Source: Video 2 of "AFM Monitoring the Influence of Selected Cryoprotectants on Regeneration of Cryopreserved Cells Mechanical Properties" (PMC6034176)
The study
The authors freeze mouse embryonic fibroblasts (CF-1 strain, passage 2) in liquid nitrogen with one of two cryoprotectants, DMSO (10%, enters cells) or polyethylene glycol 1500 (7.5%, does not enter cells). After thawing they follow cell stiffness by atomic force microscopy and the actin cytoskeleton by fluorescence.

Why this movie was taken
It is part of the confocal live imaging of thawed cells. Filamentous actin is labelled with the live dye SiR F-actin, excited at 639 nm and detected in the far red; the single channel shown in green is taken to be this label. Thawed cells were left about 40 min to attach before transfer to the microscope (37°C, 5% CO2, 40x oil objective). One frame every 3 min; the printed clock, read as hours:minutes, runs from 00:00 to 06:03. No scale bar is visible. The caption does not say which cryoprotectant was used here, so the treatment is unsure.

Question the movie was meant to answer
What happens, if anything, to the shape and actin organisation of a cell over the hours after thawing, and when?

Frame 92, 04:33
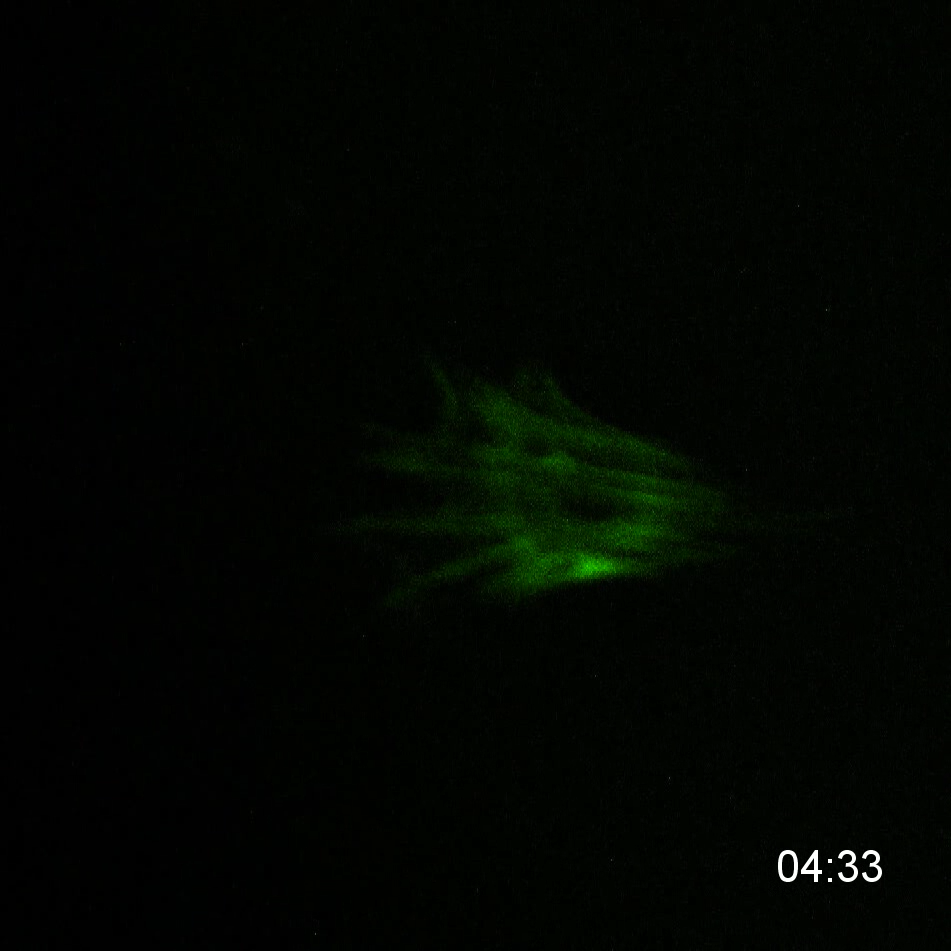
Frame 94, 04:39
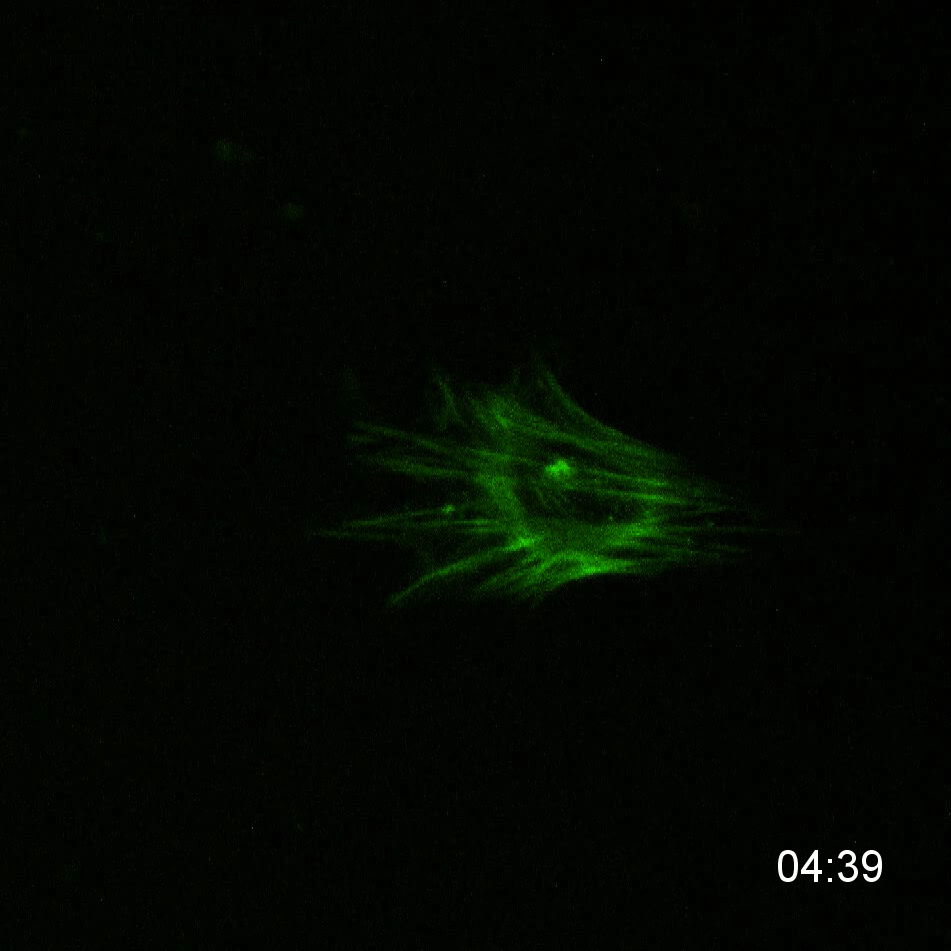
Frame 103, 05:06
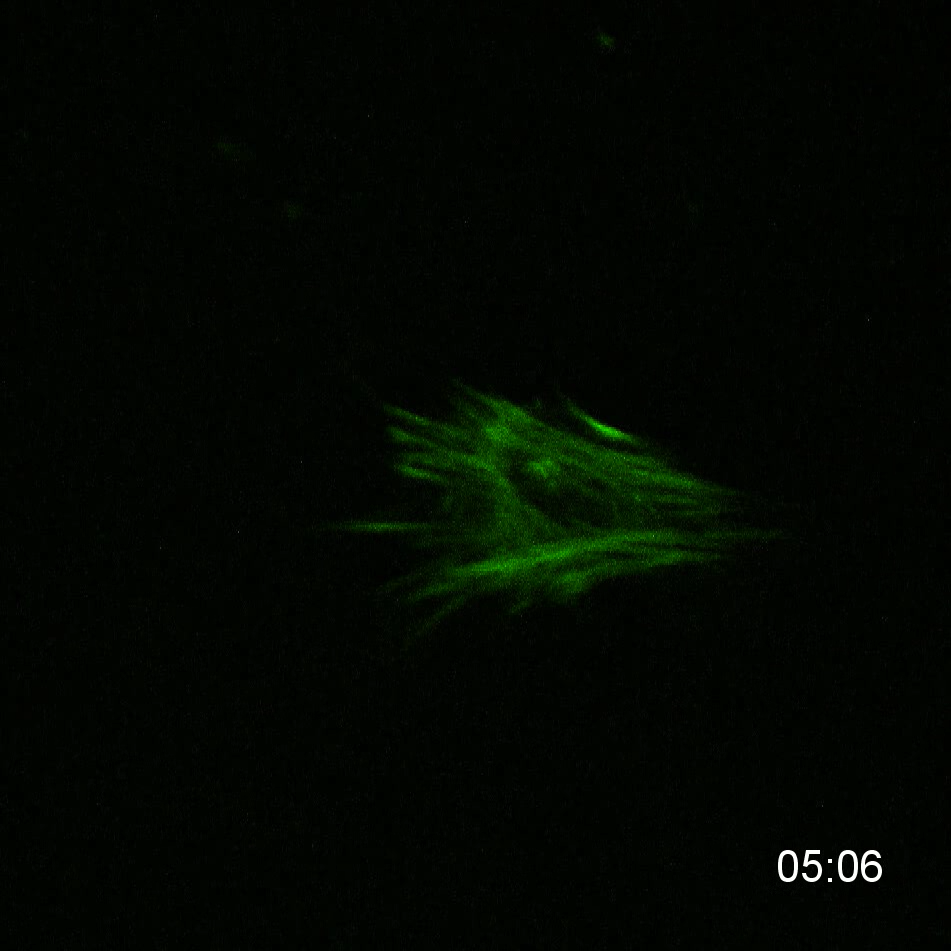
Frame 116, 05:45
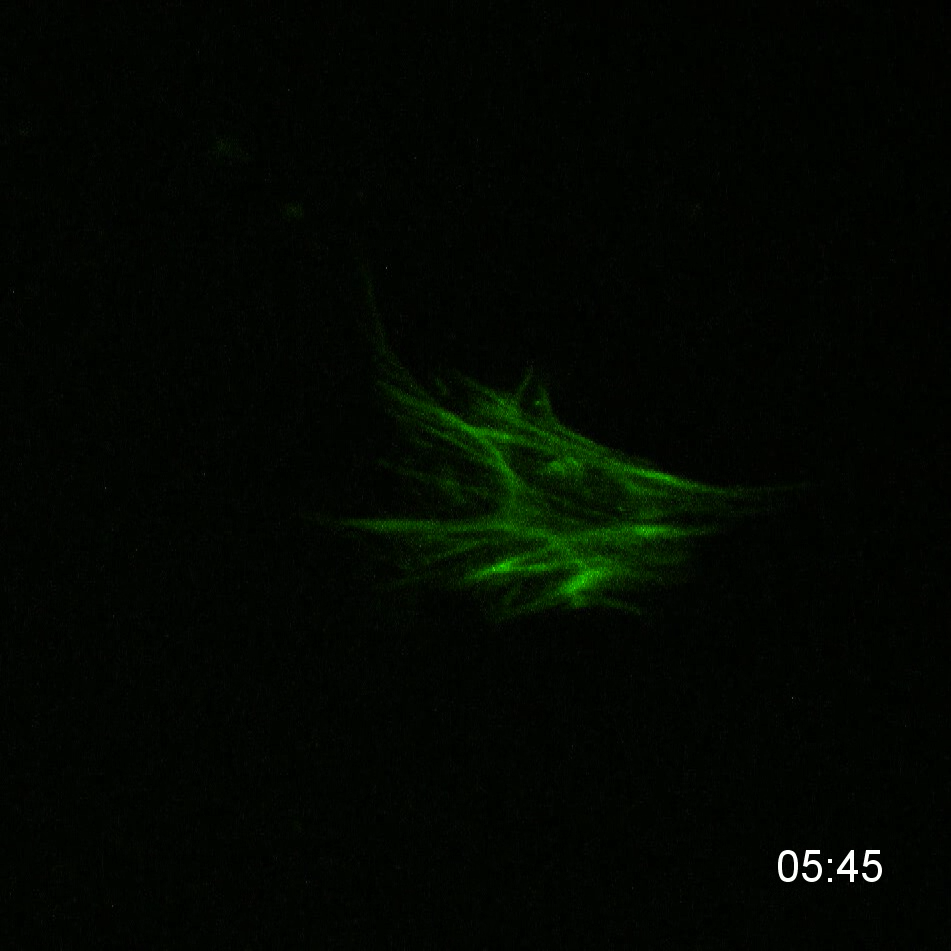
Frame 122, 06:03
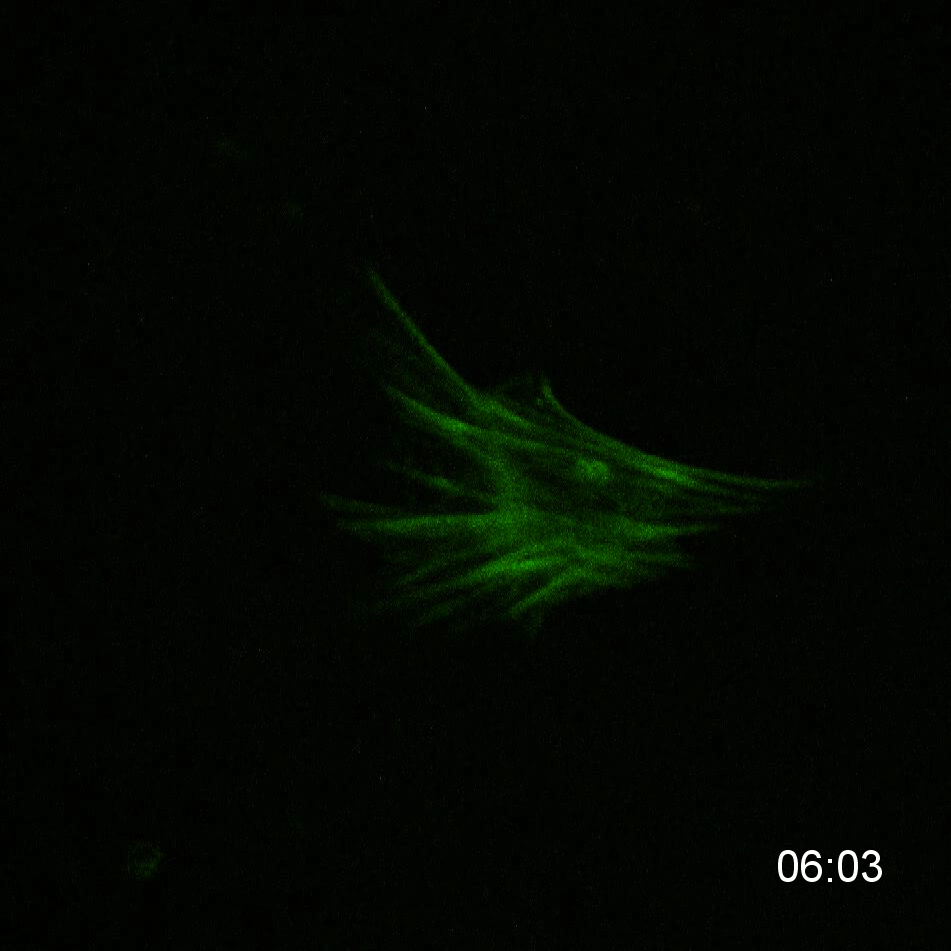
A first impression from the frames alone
A fixed F-actin punctum outside the retracted edge is later recaptured by new spikes and a retained anchor. Seen: after the upper spike is lost at 05:00, a tiny SiR F-actin dot sits just beyond the upper margin. It is visible from about 05:06 and clear at 05:21, 05:30, 05:42, 05:45, 05:51 and 06:03. It keeps almost the same place in the field while nearby bundles disassemble and the nuclear-region body moves. From about 05:39 small spikes grow around it, and the spike that survives to 06:03 reaches it. The notes mention the spikes but not the dot. Known: retreating cells leave retraction fibres, membrane remnants and adhesion material on the substrate. Inference: the dot may be an adhesion-linked remnant or a persistent podosome-like point that guides re-attachment, so the cell rebuilds an anchor where one failed. It could also be debris the spikes met by chance.

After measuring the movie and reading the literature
Actin dot lingers where a cell edge withdrew
When one thawed mouse cell pulled in a corner, a small actin-rich dot stayed in nearly the same place just beyond the bright edge, and the edge later spread out past it, but the new spikes grew beside the dot and did not reach it.

Three tests the idea needs could not be met: there is no adhesion or membrane label, one dot is too few for a chance test, and a blur control failed to show that the dot is joined to the cell. What follows is one event in one cell.

A mouse fibroblast, probably frozen in PEG1500 (inferred from the preview still), loses its upper corner between 04:57 and 05:00. The first reader saw a tiny actin dot beyond the new edge and suggested that new spikes recapture it as an anchor.

The dot is real. In all 19 frames from 05:09 to 06:03 it can be fitted within 3 px in x and 7 px in y, with no shared drift of two glass specks. It is not old debris: before the cell covered the site nothing was there, although other specks were visible. It was absent within the cell edge at 04:36-04:45 and distinct by 05:06-05:09, with an ambiguous faint spot just before the collapse. It is unusual here: among 33 loss regions in this movie and 75 in Video 1, which overlap in time and are not independent, no other spot lasted even two of the next four frames.

Recapture is not supported. Neither of the two small spikes meets the dot. The survivor runs 7-15 px to its right without closing the gap, and the dot remains a separate peak to the last frame. From about 05:24 the margin re-extends over a broad front, as strongly 40-60 px to the left as near the dot. The largest new anchor, the long upper-left spike, grows where no lasting isolated dot was detected. The dot's peak rises but its total light does not, so recruitment of actin is not shown.

Whether the dot is inside or outside the membrane cannot be told. A faint wedge seemed to join it to the cell, but blur from the bright body explains it in one fit (2.78 predicted, 2.67 seen), and in the other its excess lies within control scatter.

My best reading is a small substrate contact still held by the cell (about 0.45), with a detached remnant next (0.30). The identity and cause are untested. Text, Figures 1-4, Image_1 and the supplement text do not mention it. Fixed adhesions overrun by a fluctuating fibroblast edge are known (PMC4167701), and so is return to a former footprint along retained fibres (PMC7614879). What is left is one long-lived dot, of low interest until an adhesion marker and many collapses are imaged.

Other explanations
1. Detached remnant of the lost spike (retraction-fibre piece or migrasome-like body). For: emerges around the spike loss; no link to the cell is shown above blur. Against: it wanders 3-6 px while the specks do not; no fibre is resolved. About 0.30.
2. Podosome-like actin core in the edge. For: compact, actin-rich, long-lived. Against: single, no ring resolvable, no marker. About 0.10.
3. Debris or vesicle from the medium or the cell. For: other fluorescent specks exist in this dish. Against: absent at the site in frames 1-10; emerges within the cell edge. About 0.09.
4. Guiding anchor that seeds the new spikes (first reader). For: 2 small spikes arise within about 25 px. Against: 0 of 2 meet it; haze at 109-110 is as strong or stronger at x 480-500 than at 530-550; the largest new anchor, the long upper-left spike, grows where no track of 3 or more detections was found. About 0.06.
Stage drift, hot pixel and splice: excluded.

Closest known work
Nearest: PMC4167701 (opened, passages): in spreading rat embryonic fibroblasts, beta3-integrin adhesions on filopodia shafts are overrun by an advancing and retracting lamellipodium and then mature. Same: a fixed spot at a fluctuating fibroblast edge that the edge passes. Differs: integrin label and many events; here one actin dot, no adhesion label. Left as new: only that one such dot lasted about an hour in a thawed cell.
PMC7614879 (opened, passages): retraction fibres and adhesions kept through mitosis guide respreading into the old footprint. Same: re-occupation of an earlier site. Differs: mitosis; here guidance is not shown.
PMC4458878 (opened, passages): podosome-like actin nodules in spreading platelets, median life 22 s. Differs: this dot lasts at least 54 min.
PMC9786993 (not opened, abstract): migrasomes on retraction fibres. Differs: no fibre or vesicle resolved here.
PMC6347223 (not opened, abstract): F-actin of adherent stem cells after cryopreservation; no edge dynamics in the abstract.

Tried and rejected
Glass debris present beforehand: rejected by frames 1-10. Stage drift: rejected. Dot at the tip of a thin residual lamella: I held this at first from the faint wedge, but blur from the bright body can account for it in one of two fits and the excess is within control scatter in both, so I withdraw it as shown. Dot moving with the bulk margin: no clear link in frames 102-113 (Spearman -0.10, p 0.75 left; -0.53, p 0.08 right). Growth in actin: flux does not rise. Re-extension starting at the dot: haze is broad, though haze at 560-580 includes the tip of the right bundle. Chance test of spikes against dots: cannot be run with 1 dot and 2 spikes. Adhesion or membrane identity: cannot be run, one channel only.

